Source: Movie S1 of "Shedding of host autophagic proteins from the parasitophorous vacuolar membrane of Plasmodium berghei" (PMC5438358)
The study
The authors use live imaging in mice and in cultured cells to follow host autophagy proteins at the parasitophorous vacuolar membrane (PVM), which encloses the parasite inside its host cell, and at the tubovesicular network (TVN), a known extension of the PVM into the host cytoplasm.

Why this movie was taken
It is part of the basic in vivo description. It is intravital microscopy of the exposed liver of an anaesthetised gfp-lc3 transgenic mouse infected with P. berghei expressing mCherry. Red is the cytoplasm of one young parasite (a liver schizont, about 24-25 h after infection). Green is host GFP-LC3, an autophagy marker that can be free in the cytoplasm or bound to membranes, including the PVM. Single merged panel; the white arrowhead was added by the authors. Stated interval 2 min; the printed clock (min:s) runs from 00:00 to 36:31. Scale bar 10 µm.

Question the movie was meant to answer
In the living liver, where is host LC3 relative to a young parasite, and does its distribution or shape change over about half an hour?

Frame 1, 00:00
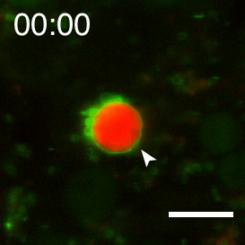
A single liver schizont is growing inside a hepatocyte of a living mouse, enclosed by the PVM, the membrane across which it must obtain host nutrients and where host defences meet it. The TVN extends this interface into the host cytoplasm. Host LC3 is normally a soluble protein until conjugation to lipid anchors it on autophagosomes or, in some infections, directly on a pathogen's vacuole. In cultured hepatocytes, LC3 is known to coat the P. berghei PVM, yet many parasites survive (PMC5995216). The movie tests where LC3 sits in the intact liver and whether that arrangement is stable.

At the start, the parasite is compact and round, nearly 8 µm across, and shows no sign of breakdown, although its mCherry is too bright on this display to reveal internal detail. Host GFP-LC3 is concentrated around it but unevenly: a thin rim, consistent with LC3 on the PVM, follows much of its border, including near the arrowhead, while thick, lumpy deposits with a short projection cover one side. These deposits are probably LC3-positive TVN, though clustered autophagosomes or other host vesicles could look the same. Faint, smooth discs nearby are probably hepatocyte nuclei containing soluble GFP-LC3, and the scattered dim patches could be host vesicles or autofluorescence.

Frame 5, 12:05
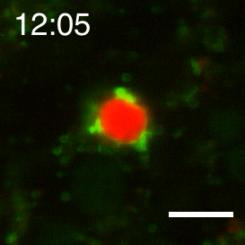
The host LC3-positive membranes around the parasite change appearance within minutes, and much of this comes from the slice, while the parasite itself stays intact at about 7.6 to 7.8 µm across. At 02:00 and 04:00 LC3 already forms three groups, including a patch at the arrowhead site that reaches about 1.5 µm from the parasite. By 06:00 that patch is gone and the thick flank band and thin PVM rim look much as they did at the start. At 12:05, after a six-minute gap, the three groups are back, and the arrowhead patch now reaches 2 to 3 µm. Its going and coming fit a focal plane that moves with breathing better than LC3 leaving and rebinding, although its longer reach at 12:05 could be real outgrowth.

The flank band also sent out a finger with a faintly hollow tip by 04:00, which was short again by 06:00. The hollow tip hints at LC3 on the membrane of a tubule or vesicle, rather than a solid aggregate, which fits a mobile TVN; host vesicles docking at the PVM remain possible. The thin rim is dimmer at 12:05 and the flank hazier, but the rim can still be followed between the clusters, so LC3 has not been released from the PVM.

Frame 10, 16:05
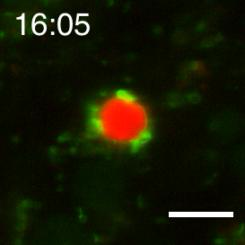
The host keeps its LC3-positive membrane in three patches on the parasite's surface while each patch changes shape within two minutes, as expected if mobile TVN or docked vesicles stay tethered to the PVM. The patch at the arrowhead site is present at 12:05, 14:05 and 16:05: it is broad and dim at 14:05, then by 16:05 brighter and spread along the border, with a small dark gap and a short projection. Because a weaker patch was there at 02:00 and 04:00 and not at 06:00, this persistence does not prove that LC3 membrane has been gained since the start; the slice may simply have stayed at a depth that includes it. The gap again suggests tubules or clustered vesicles rather than a solid aggregate.

The opposite flank thickens into a lumpy band at 14:05, when the arrowhead patch is weaker, and is hazier by 16:05, when that patch is brighter. Such a trade-off is expected if the two groups sit at different depths on the PVM. The thin rim is also clearer at 14:05, so its dimming at 12:05 was probably mostly focal. The parasite looks round at 14:05 and angular again at 16:05, so that shape may also reflect the slice; its size shows no sign of damage.

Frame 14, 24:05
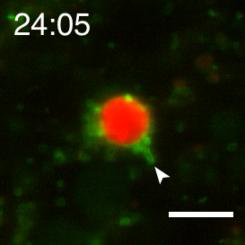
The host LC3-positive membrane at the arrowhead site is now drawn out into a tapered process reaching about 4 µm from the parasite into the hepatocyte cytoplasm, as expected of a TVN tubule extending from the PVM. The patch there reached about 2 µm at 18:05, 2.5 µm as a thick bright lobe at 20:05 and nearly 3 µm as a lumpy cluster with a short point at 22:05, so the outgrowth was gradual but most of it came in the last two minutes. A tubule tilting into focus could look as sudden. Pulling by host motors is a plausible but untested cause. The process could widen the exchange surface or carry LC3 away from the PVM, but it remains attached and nothing has detached.

The patch across the parasite breaks from one cap into beads and is a single small spot by 24:05, again suggesting tubules or vesicles. At 20:05 the flank patch nearly disappears and the arrowhead lobe is at its brightest, just when the parasite looks smaller and blurred; both largely reverse by 22:05, so both were probably focal. The parasite, nearly 8 µm across, still looks intact.

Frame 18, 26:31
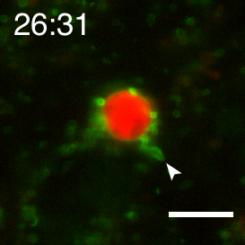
The LC3-positive process holds its attachment beside the parasite while its outer part swings at least 20° and widens near its end from about 1.2 to 1.6 µm, so the host-facing membrane there behaves like a flexible, tethered TVN extension. It now reaches about 5 µm into the hepatocyte cytoplasm. Its lasting through a second time point makes a brief focal artefact less likely, though the gain of under 1 µm in length could still be tilt. The narrow base and broader tip, with edges only slightly brighter than the centre, would suit a membrane sac or looped tubule, but are weak evidence for one. A round LC3 body sits at the base, where a smaller bright spot already lay at 24:05. Host motors or cytoplasmic movement could be bending the process.

LC3 also marks a round body a little over 1 µm wide on the opposite flank, where a small spot sat before, and a smaller one on the process side. They look ring-like, but their centres are barely dimmer than their edges. They are probably vesicles or tubules seen end-on. Docked autophagosomes would look similar, and sharper focus may have revealed them. The small spot across the parasite persists. The parasite stays nearly 8 µm wide; a duller mCherry patch near the process, already faint earlier, is no clear sign of damage.

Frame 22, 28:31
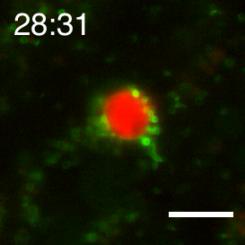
The LC3-positive process keeps its reach of about 5 µm but slims from a broad, sac-like tip to a strand about 1.1 µm wide, close to what this image can resolve, with a small fork at its end. Holding its length while losing width fits a flexible TVN tubule, although a flattened sac or loop turning edge-on would look the same. The round LC3 body at its base, already there two minutes ago, is now about a third brighter and about 1.2 µm across. Membrane may have drawn back into it from the process, or a vesicle docked there may have come into better focus.

On the same flank, LC3 resolves into a row of beads hugging the parasite, where two minutes earlier there were a few bodies and a diffuse patch. Vesicles gathering at the PVM, or tubules seen end-on or beading, could produce this. The opposite flank is hazy and its round body is gone, so a tilted or shifted focal plane probably explains part of the asymmetry. The slightly narrower parasite could also be a different slice; its mCherry remains contained.

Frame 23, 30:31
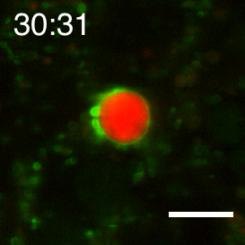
The PVM still carries host LC3 around much of this parasite: a thin, nearly continuous rim now follows the flank where the beads sat. The beads and the attached process are no longer visible, while thick LC3 covers the opposite flank as two lobes, about 1.7 and 2.6 µm long and separated by a narrow cleft, plus a cap beside them. This arrangement closely resembles the one at 00:00 and 06:00, so the flank deposit has probably stayed in place through the half hour and been out of focus in between. The lobes are sharper here than the haze of two minutes ago and could be packed TVN membrane or docked vesicles.

Such a complete switch of sides is more likely a new slice than LC3 crossing the parasite. The parasite is also rounder and wider, nearly 8 µm, and the surrounding host puncta have changed too. The process may have retracted, detached or left focus. Two faint LC3 patches lie about 5 µm from the parasite, one of them roughly in line with the earlier tip, so part of the process may still be there out of focus, but neither can be identified as its remnant. The parasite's mCherry remains contained, and the persistent duller patch could be an internal structure excluding it, such as a nucleus.

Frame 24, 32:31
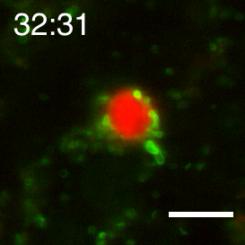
The host's LC3-positive extension probably persisted through the last interval. A process again reaches about 5.5 µm into the hepatocyte cytoplasm on the flank where beads again line the parasite, so its absence at 30:31 is better explained by a different slice than by retraction or detachment. The parasite's smaller, softer outline, now about 7 by 7.7 µm, and the weaker LC3 lobes and rim also fit a focal shift.

The process now has two parts: a bright, elongated body about 3 µm long near the parasite, and a dimmer loop beyond it whose centre is slightly darker than its sides. LC3 outlining that loop suggests a membrane-bound tubule or sac rather than a protein aggregate. The bright part starts where the round body sat at 28:31 and extends outward from there, so that body may have lengthened along the process; folded or stacked TVN membrane, or a separate vesicle lying against it, could look the same. LC3 dips between the bright part and the parasite but stays well above the surrounding cytoplasm, so the process may still be joined to the PVM; blur from the bright body could also fill a real gap. The bead overlapping the parasite's edge probably lies on the PVM, and the mCherry remains contained.

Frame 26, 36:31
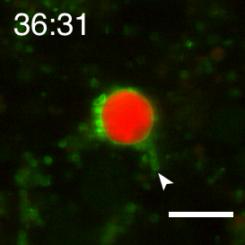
The host's LC3-positive process is joined to the PVM in this view. By 34:31 it is a strand a little over 1 µm wide running continuously from the thin PVM rim, and by 36:31 a dimmer one still reaching about 5.5 µm, with faint LC3 bridging its base to the rim. That supports a TVN tubule rather than a detached body. The bright body is gone from view; it may have left focus, or its membrane may have spread along the tubule. The rim is sharp and the opposite flank thick with LC3, as at 00:00 and 06:00, yet no process was visible then, so its presence now is the best sign that a real extension has formed, although the depth may not match exactly.

On the opposite flank, LC3 forms a stack of beads and ring-like bodies that holds its place across both time points while the end one elongates, suggesting tethered tubules or docked vesicles that reshape locally. The parasite is rounder and about 8 µm wide, probably mostly a slice nearer its middle, though slight growth cannot be excluded. Over the half hour, LC3 stays enriched around an apparently intact parasite while its extensions keep changing shape, but the movie does not show what moves them or whether they help or harm the parasite.

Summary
The parasite grows inside a hepatocyte, enclosed by the PVM, where host LC3 can bind. The TVN extends this membrane into the host cytoplasm. At 00:00 LC3 forms a thin rim around much of the parasite and thick deposits on one flank, with little beyond the rim at the arrowhead site. A patch at that site is visible at 02:00-04:00, absent at 06:00 and back at 12:05-16:05, so its first appearances depend on the slice. From 18:05 it reaches steadily further, from about 2 µm to about 4 µm by 24:05, when it is a tapered process, and about 5 µm by 26:31, when it swings and widens; by 28:31 it is slimmer. At 30:31 the process is out of view, probably because the slice changed, while the rim and flank lobes are sharp. It is visible again at 32:31 and still reaches about 5.5 µm at 36:31, with LC3 linking it to the rim. This fits a tethered, flexible TVN tubule. The parasite's mCherry stays contained throughout, with no visible sign of damage.

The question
The movie answers this partly. Location is clear: LC3 is concentrated around the parasite, as a thin PVM-like rim (00:00, 30:31, 36:31), thick flank deposits, and a process reaching into the host cytoplasm (26:31, 36:31). Its apparent distribution changes within minutes: compare 00:00, 16:05 and 26:31. Much of that is focal, because LC3 at the arrowhead site and on the opposite flank trade brightness as the parasite's outline blurs and sharpens, and the starting pattern returns at 06:00 and 30:31. The process is the best-supported change: it lasts from 24:05 with one lapse, and is present at 34:31-36:31 in views with a sharp rim and full flank, where 00:00 and 06:00 showed none. Without a PVM or TVN marker, docked host vesicles cannot be excluded, and one parasite cannot show how typical this is or whether LC3 affects survival.

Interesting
1. LC3 is thick on the flank roughly opposite the process whenever the rim is sharp (00:00, 06:00, 30:31, 36:31). The PVM may have a lasting LC3-rich domain, perhaps a TVN cluster; in other work such clusters are rather stationary and hold LC3 less mobile than the PVM does (PMC5995216). Confidence: moderate that the deposit lasts, low that it is related to the process, since the two sides may simply lie at different depths. Fast z-stacks with PVM and host-organelle markers would test it; bleaching the flank in vivo would show whether LC3 there is stable or exchanging.

2. LC3 seems to outline small rings and loops (26:31, 32:31, 36:31). These could be TVN tubules seen end-on, or host autophagosomes or endolysosomes docking at the PVM. Their centres are only slightly dimmer than their edges. Confidence: low to moderate that they are hollow, low on identity. Co-imaging a parasite PVM protein such as UIS4 with LAMP1, followed by correlative electron microscopy, would separate these.

3. A duller mCherry patch persists on the process side (26:31, 30:31, 36:31). It could be a parasite nucleus or another structure excluding mCherry, and its position may be coincidence; the study's 30 h schizont movie shows several round mCherry-poor spots, as nuclei might. Saturated mCherry hides detail early on. Confidence: moderate that it is real, low on meaning. DNA staining and mapping its position against processes in many parasites would test it.

